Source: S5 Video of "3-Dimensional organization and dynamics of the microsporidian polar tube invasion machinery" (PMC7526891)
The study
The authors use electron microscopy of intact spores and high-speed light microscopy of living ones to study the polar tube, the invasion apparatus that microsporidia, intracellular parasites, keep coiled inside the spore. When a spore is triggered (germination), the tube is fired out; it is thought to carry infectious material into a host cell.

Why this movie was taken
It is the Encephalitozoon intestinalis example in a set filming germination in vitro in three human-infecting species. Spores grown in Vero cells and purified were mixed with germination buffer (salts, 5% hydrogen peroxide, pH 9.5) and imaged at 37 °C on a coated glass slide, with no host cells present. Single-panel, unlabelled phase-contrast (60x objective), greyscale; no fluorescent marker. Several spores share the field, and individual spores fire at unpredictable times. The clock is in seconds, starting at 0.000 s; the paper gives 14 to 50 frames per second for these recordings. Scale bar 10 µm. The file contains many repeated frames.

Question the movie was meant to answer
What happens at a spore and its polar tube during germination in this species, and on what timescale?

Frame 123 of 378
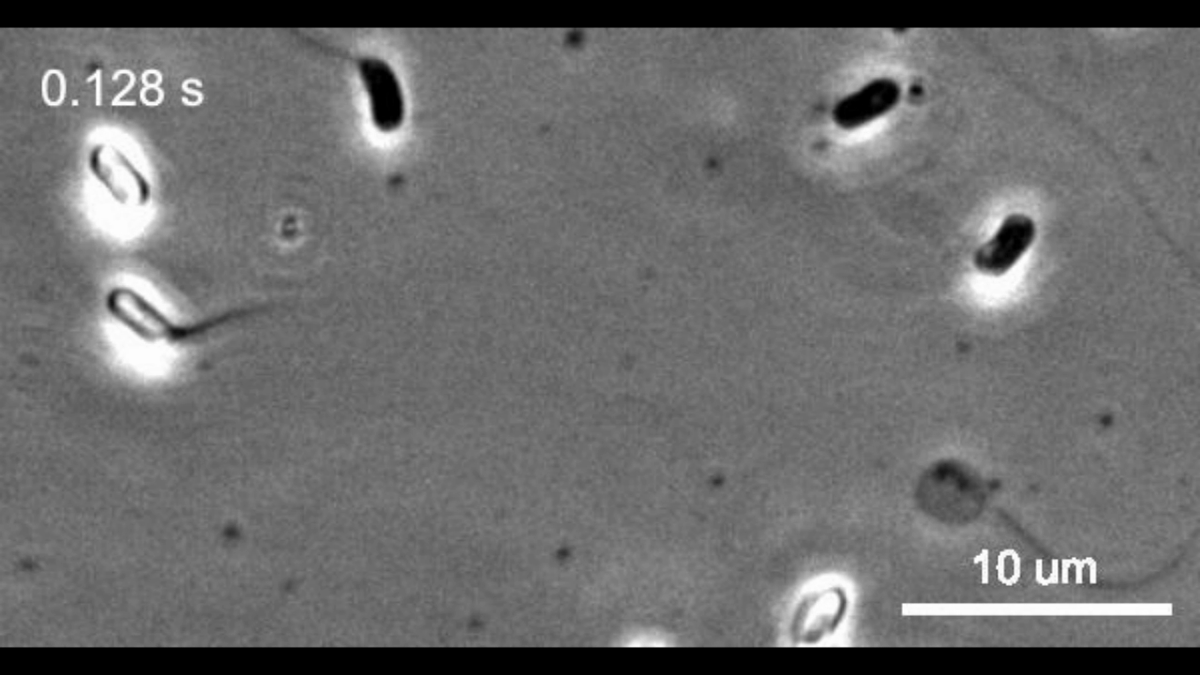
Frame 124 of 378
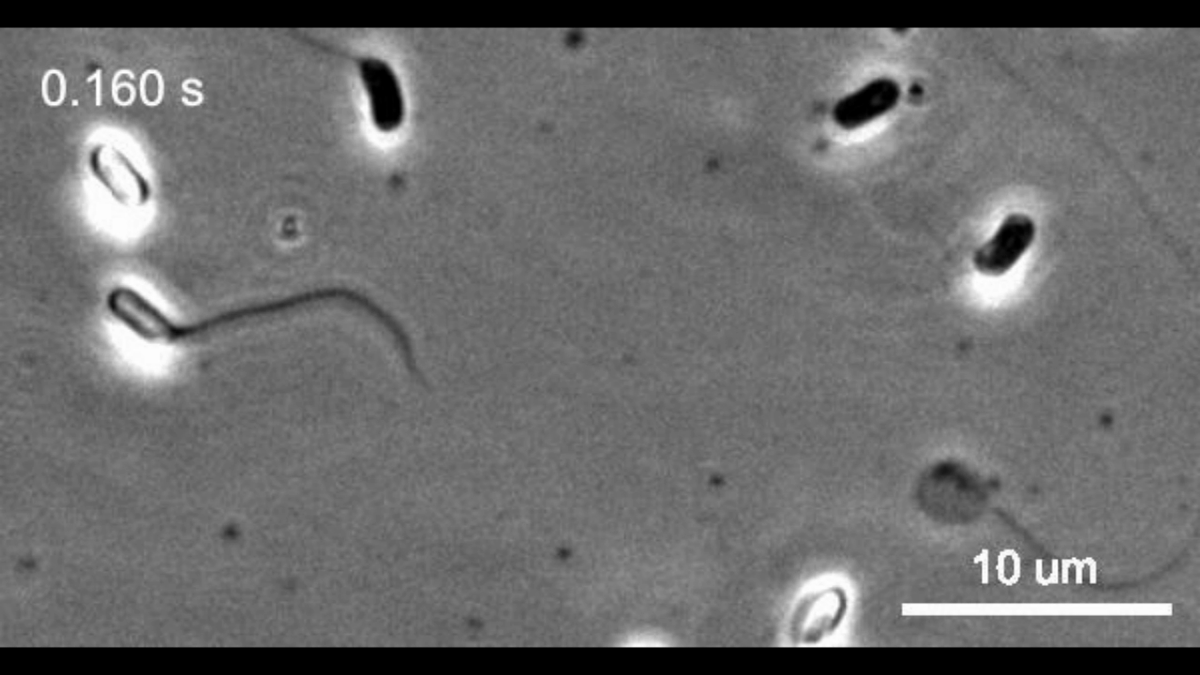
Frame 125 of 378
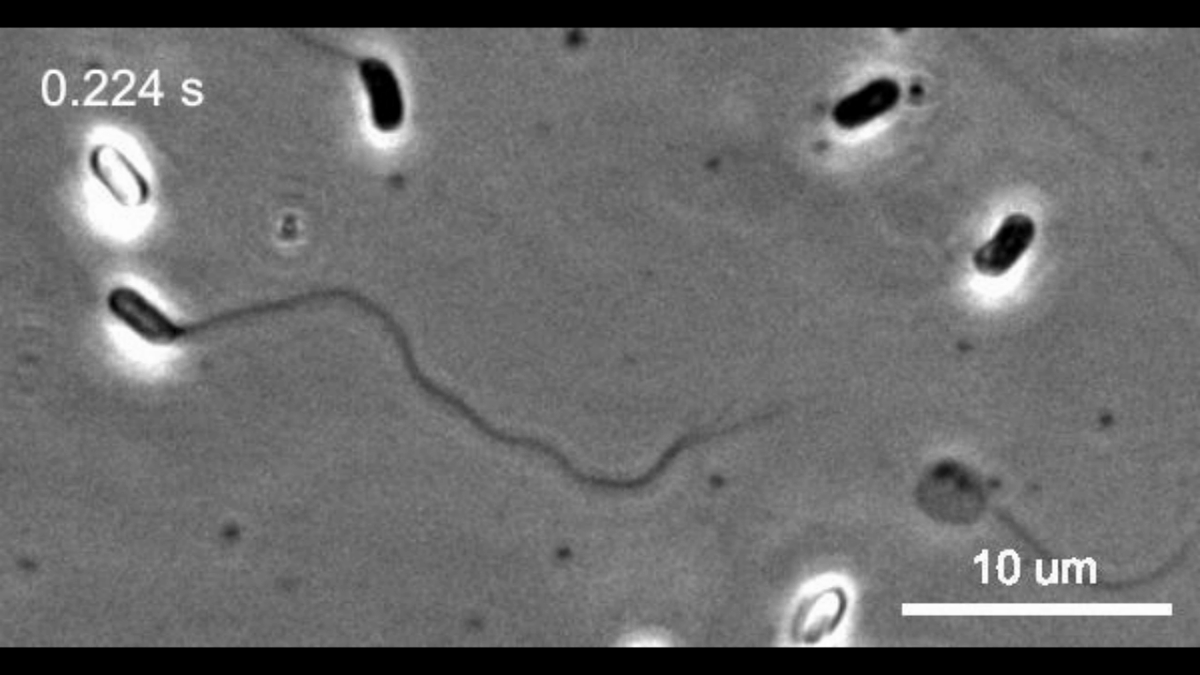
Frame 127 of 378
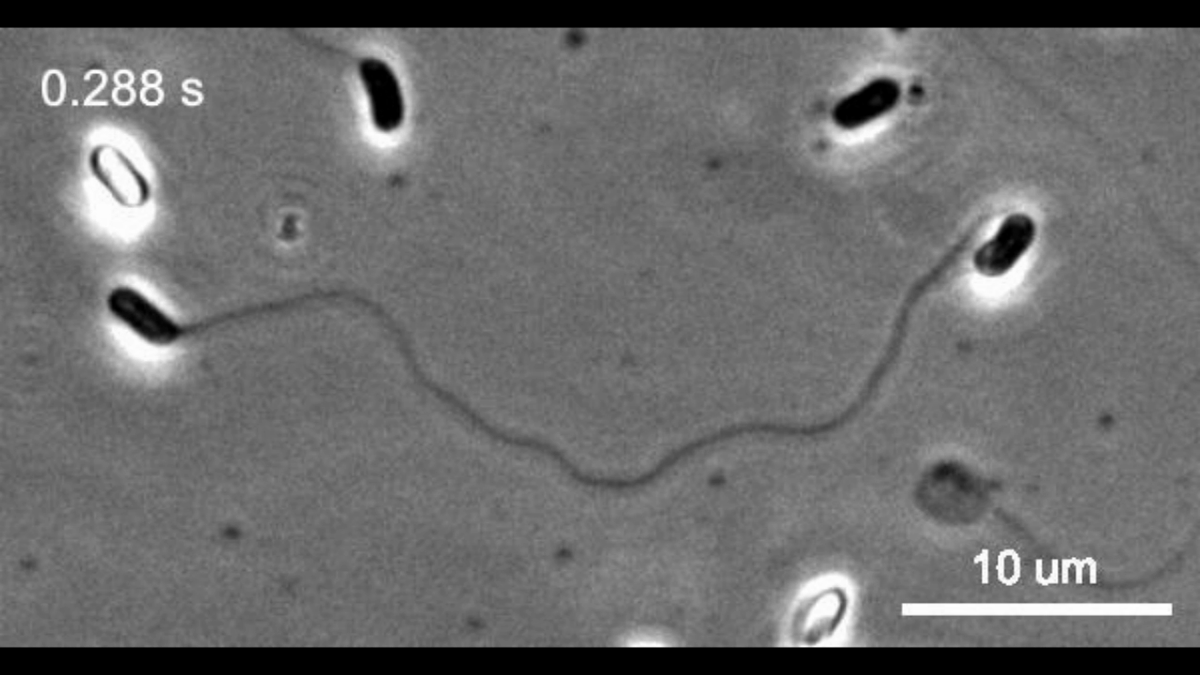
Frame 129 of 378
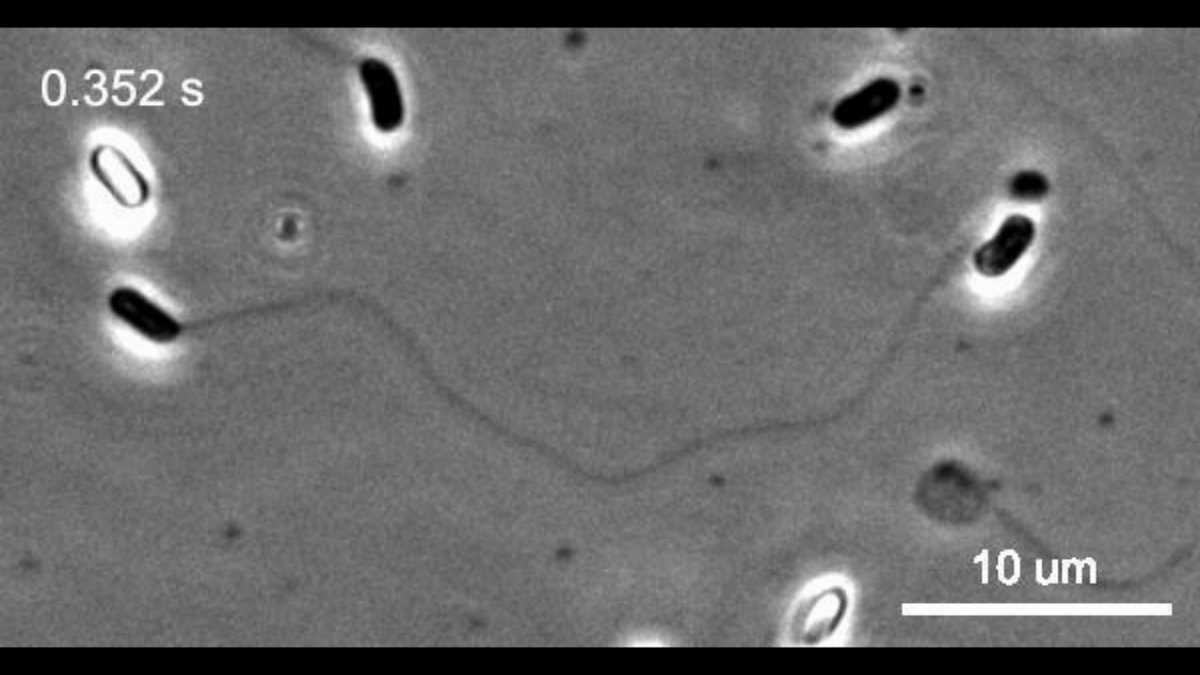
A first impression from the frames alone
Timing of tube paling matches where an everting tube should still hold unfired tube. Seen: at 0.160 s (about 11 µm out) the tube is dark along its clear length. By 0.224 s (about 26 µm) the stretch near the spore has paled while extension continues, and by 0.288 s the outer half is clearly darker. Inference from eversion geometry: with a final length near 37 µm, unfired tube (about 26 µm at 0.160 s) would fill all the exposed tube. At 0.224 s only about 11 µm is left, lying behind the tip, so the spore-side part should be free of it. The change should start when about half the length is out, near 0.19 s. A tube pushed out like a rod predicts no such internal boundary. Cargo moving through, or slight refocus, could mimic it.

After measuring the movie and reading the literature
Polar tube pales early, but not as predicted
In this one firing, a microsporidian's tube loses much of its darkness before its cargo comes out, but it pales along its whole exposed length first and its outer part is darker even after the tube is fully out, so the pattern does not reveal leftover unfired tube.

The test this claim needs most, a measurable image at half length, is missing from the movie; the other tests mostly went against it.

A polar tube that turns inside out as it fires should, until half of it is out, carry unfired tube throughout its exposed length. After that the unfired part should shrink towards the tip. The first reader saw the spore-side tube pale at about that moment and read it as this boundary.

The paling is real in this one event; the boundary is not there when it should be. I traced the tube and measured its darkness in every image. At 0.160 s it is very dark (23 units). At 0.224 s it is 12 to 14 almost everywhere, and the stretch 12.5-19 µm out is only 1.10 times as dark as that near the spore. Even with a whole frame of motion smear, the geometry keeps unfired tube in that stretch nearly all the time and near the spore about half the time or less. A clear difference appears later, 1.45 and 1.29 times at 0.288 and 0.320 s, when the tube is fully out. It vanishes when the cargo emerges at 0.352 s. In between, the middle of the tube pales and recovers. Tube width and one old tube stay constant; a fainter old tube loses some contrast, so local focus is not excluded.

The paper's Fig 4a keeps the missing 0.192 s image: at about half length the tube looks dark all along. The timing therefore remains compatible with half length, but spore darkening falls in the same interval.

Slower firings help. In S6 (E. hellem) the inner tube pales in outward order, but at about 1.2 µm per µm of tip advance rather than 2, from about 61% of final length, and the outer part stays dark until cargo exit. S3 (A. algerae) also has a darker outer part until cargo exit, with no front fitted; S4 (E. hellem) slopes the other way. So 3 of 4 complete firings show a paler spore side at full extension. S9 is spoiled by defocus.

My reading, inferred and untested, is that darkness mostly follows dense contents, part of which waits in the outer tube until expulsion. The paper already says eversion would admit cargo only after 50% extension; later work draws the same geometry and notes a mid-tube pause; cryo-tomography shows filled and empty tubes. What is left as new is a contrast profile, of modest value. Nothing here argues against eversion itself.

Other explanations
1. Unfired tube inside an everting tube sets the inner/outer contrast (first reader), about 10%. For: the drop falls between 0.160 s (about 11 µm) and 0.224 s (about 25 µm), which brackets half length; Fig 4a at about half length is still dark. Against: at 0.224 s a final length of 37-40 µm and a full-frame smear predict inner tube present for 0.31-0.52 of the exposure at 5 µm but 0.95-1.0 at 14.5-17.5 µm; if the extra darkness at 0.160 s is inner tube this means a strong rise, and the measured ratio is 1.10. The dark outer part persists at full extension. In S6 the half-paling point moves about 1.2 µm per µm of tip advance, not 2, starts at about 61% of length and has reached only about 24 µm when the tip is at 54 µm. This does not argue against eversion itself, only against reading it from contrast. Unfired length need not equal fired length (E. hellem 22 µm inside, 53 µm outside), which weakens any exact prediction.
2. Local height or focus change of the new tube, about 25%. For: non-monotonic contrast; the fainter old tube loses contrast; S9's spore side is a defocused double line. Against: constant width; brighter old tube steady; S6 width and most debris dots steady.
3. Wall change such as stretching, about 13%. For: E. hellem tubes shorten after firing; loaded and empty tubes differ in wall and width (PMC10931468). Not tested here.
4. Frame blending or display artefact, about 2%: both passes repeat the same images and background is steady.

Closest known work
PMC10942582 (opened, passages), nearest: eversion models that draw uneverted and everted stretches before and after 50% firing, and a report that the nucleus pauses mid-tube and is then abruptly expelled. Same geometry; no contrast profile in the passages read.
PMC7526891 (opened, source): same event and same half-length logic, timed with stained nuclei in A. algerae; tube darkness not measured in what I read.
PMC10931468 (opened, passages): cryo-tomography of Vairimorpha tubes, cargo-filled (over 120 nm, thin wall) and empty (under 120 nm, thick wall); same filled/empty distinction, static, another species.
PMC10865828 (abstract only): polaroplast transport through the tube.
Left as new: only a contrast profile along living tubes and the dark outer part before cargo exit.

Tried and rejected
Looked for a 0.192 s image in both passes: none. Tested global focus, drift and brightness: not enough to explain the drop, though a faint old tube does lose some contrast. S9 as a test of retained unfired tube: contrast rises away from the spore, but the spore side is out of focus. S8 not measured. In S6 the 28-36 µm bins were excluded because a bright spore halo inflates them, so the stall position is uncertain within 27-36 µm. In S4 values beyond 9 µm after frame 130 were dropped because the tube moves off the path, and the path covers only the first 32 µm. S3's path has short spurs on the wavy tube and misses the last hook; only broad bins are used and no front was fitted. Not run: measurement of the tinted Fig 4a column; labelled cargo does not exist for these events.

